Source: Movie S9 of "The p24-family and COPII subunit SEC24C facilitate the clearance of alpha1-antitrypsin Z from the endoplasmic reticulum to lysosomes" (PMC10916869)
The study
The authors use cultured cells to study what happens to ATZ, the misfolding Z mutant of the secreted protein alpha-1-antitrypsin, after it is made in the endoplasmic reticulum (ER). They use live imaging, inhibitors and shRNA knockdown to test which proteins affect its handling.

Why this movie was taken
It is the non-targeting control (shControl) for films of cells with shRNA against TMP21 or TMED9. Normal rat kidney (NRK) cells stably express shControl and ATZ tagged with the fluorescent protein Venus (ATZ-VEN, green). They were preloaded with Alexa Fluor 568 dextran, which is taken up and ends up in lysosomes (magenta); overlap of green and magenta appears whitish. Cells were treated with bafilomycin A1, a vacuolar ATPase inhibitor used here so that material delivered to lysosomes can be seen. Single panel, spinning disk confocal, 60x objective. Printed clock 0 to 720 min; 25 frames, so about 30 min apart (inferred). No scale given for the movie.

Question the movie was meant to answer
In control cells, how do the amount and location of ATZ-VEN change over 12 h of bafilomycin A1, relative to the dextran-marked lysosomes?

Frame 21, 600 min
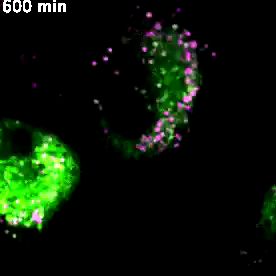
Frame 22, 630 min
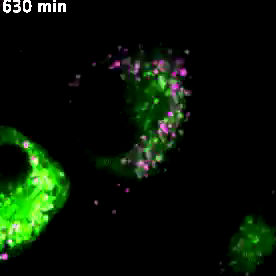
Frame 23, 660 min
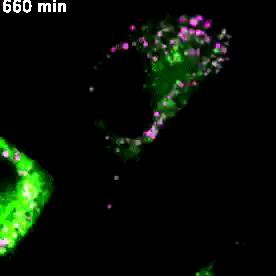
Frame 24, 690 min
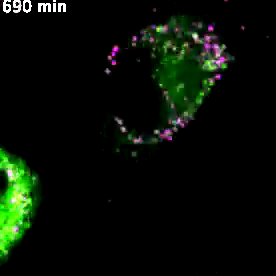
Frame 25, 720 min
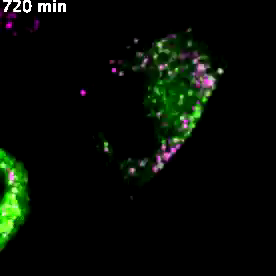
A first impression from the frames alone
ATZ-VEN-rich, dextran-poor puncta sit directly against dextran-bearing lysosomes late in the film. From 600 min many small Venus-rich puncta sit against dextran-rich or whitish ones, sparse at 660 min and forming a row at 690 and 720 min. A Venus-rich punctum touching a paler one at 720 min, with almost no ER around it, shows that this is not only overlap with the pool. They may be ATZ carriers or autophagosomes docked but not fused, or lysosomes or degradative compartments that took up little dextran. Docking without fusion is plausible because bafilomycin can impair autophagosome-lysosome fusion in some systems. Channel misregistration or organelle movement between sequential exposures could also make side-by-side pairs.

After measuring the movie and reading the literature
Green spots beside dyed lysosomes: no proven docking
Late in this one-cell film about a quarter of the spots carrying the misfolded protein look much greener than the dye-filled lysosomes around them, but they are not reliably closer to those lysosomes than chance, and the compressed colour cannot tell a lysosome with little dye from a separate carrier.

Two tests needed to identify these puncta are missing or failed: there is no lysosome membrane marker in this film, and the dextran content of small green spots cannot be read securely through its compressed colour. The conclusion is limited accordingly, and to one cell.

What is seen is that 96 of 414 Venus puncta in the last five frames carry less than half as much dextran signal as Venus, and 18 carry almost none. Some lie beside magenta or whitish spots, including the doublet beyond the nucleus at 720 min. They are not a late class: the dextran share of Venus puncta slides from 0.65 at 390 min to 0.42 at 720 min.

Being 'directly against' lysosomes is not shown to exceed crowding. Raw ratios give 9 pairs of 99, against 18.7 expected from shuffling; local contrast gives 23 of 68 against 15.3, which favours pairing, but that measure is biased by rings around bright spots and shows the same excess before 600 min. A channel shift does not explain the pairs: mean offsets are at most 0.1 px.

Do the green puncta contain dextran? Sixty-three of 96 have a coincident dextran peak, though fewer than half do in frames 21 and 23. Pure-green spots planted in the same frames and moderately compressed gain similar false peaks, in 80-88% of cases in the haze. In the shTMED9 film many green puncta keep almost no magenta, 211 of 469 Venus puncta, which suggests milder leakage, but it is a different cell. The content is therefore undecided.

I favour lysosomes with little dye (55%). Dextran was a 1-2 h load, ATZ keeps arriving under bafilomycin, and in films with LAMP1 few late Venus puncta lack the marker. Non-lysosomal ATZ puncta lying nearby, docked carriers and artefact follow. Cause and mechanism are untested; frames 30 min apart cannot show docking or fusion.

The source paper already plots incomplete ATZ-dextran overlap in controls and pictures green, whitish and magenta puncta together in Figs 2D and 4F, without discussing neighbours in the passages read. The nearest opened paper on docking shows ATZ-containing ER beside endolysosomes, unfused, in cells without STX17. Dextran is known to label LAMP1 vesicles unevenly. Nothing new is established. Raw channels, simultaneous exposure and LAMP1 with LC3 would decide it.

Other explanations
1. Dextran-negative, non-lysosomal ATZ puncta (ER concentrations, exit sites, ERGIC) near lysosomes by crowding. FOR: 18 of 414 with M/G<0.15; many such puncta in S11; Fig. 3I gives 21% ATZ-ERGIC53 overlap under bafilomycin; compression could hide more. AGAINST: 63 of 96 with coincident dextran peak, if real; LAMP1 films. 22%.
2. Carriers or autophagosomes docked but unfused. FOR: local-contrast pairing excess (p 0.013); ATZ-containing ER rests against endolysosomes in STX17-knockout cells; bafilomycin prevents autophagosome-lysosome fusion in Drosophila fat body (abstract). AGAINST: raw-ratio pairing below chance, same local excess before 600 min, no pairs in frame 24, ATZ reaches LAMP1 compartments under bafilomycin. Needs second-scale tracking or EM: cannot be run. 10%.
3. Imaging artefact as the main cause of the green/magenta split. Fixed channel shift is excluded. Movement between exposures is untestable (acquisition order not found in the Methods passages read). Half-resolution colour distorts single-spot hue, though it tends to hide green spots rather than create them. 13%.

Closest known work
PMC10916869 (source, opened): same cells and dye; incomplete ATZ-dextran overlap is plotted and mixed puncta are pictured; no neighbour analysis.
PMC12578312 (opened, passages), nearest for the docking idea: under bafilomycin ATZ accumulates in LAMP1 endolysosomes of wild-type MEF; without STX17, ATZ-containing ER lies next to endolysosomes unfused, by immuno-EM. Same cargo and drug; there the arrest needed STX17 loss.
PMC3200357 (opened, passages): dextran labels LAMP1 vesicles incompletely (57% after 1 h; >90% of Rab7/LAMP1 vesicles at longer times). Other cells, no ATZ or bafilomycin.
PMC4428688 (abstract only): bafilomycin, unlike V-ATPase loss, prevents autophagosome-lysosome fusion in Drosophila fat body.
Fregno et al. 2018 was not found or opened; known only from citations.
LEFT AS NEW: nothing established; only the unproved possibility of stalled carriers in cells with normal SNAREs.

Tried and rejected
Global channel shift: rejected. Distance to dextran peaks against random cytoplasm: 11-22% of Venus-rich puncta at 2-5 px in frames 21-25 against 41-51% of random points, but puncta with a coincident peak count as neither. Per-frame label shuffles vary from p 0.016 to 1.0, with 0.038 already in frame 19. Frame 18 alone has aligned pair directions (Rayleigh p 0.009, 7 pairs, one of many tests), before the window and with no centroid shift. Pooled raw and local tests disagree. My first claim that most Venus-rich puncta demonstrably contain dextran: withdrawn after the planting test. One script failed part way; its chroma result stands.

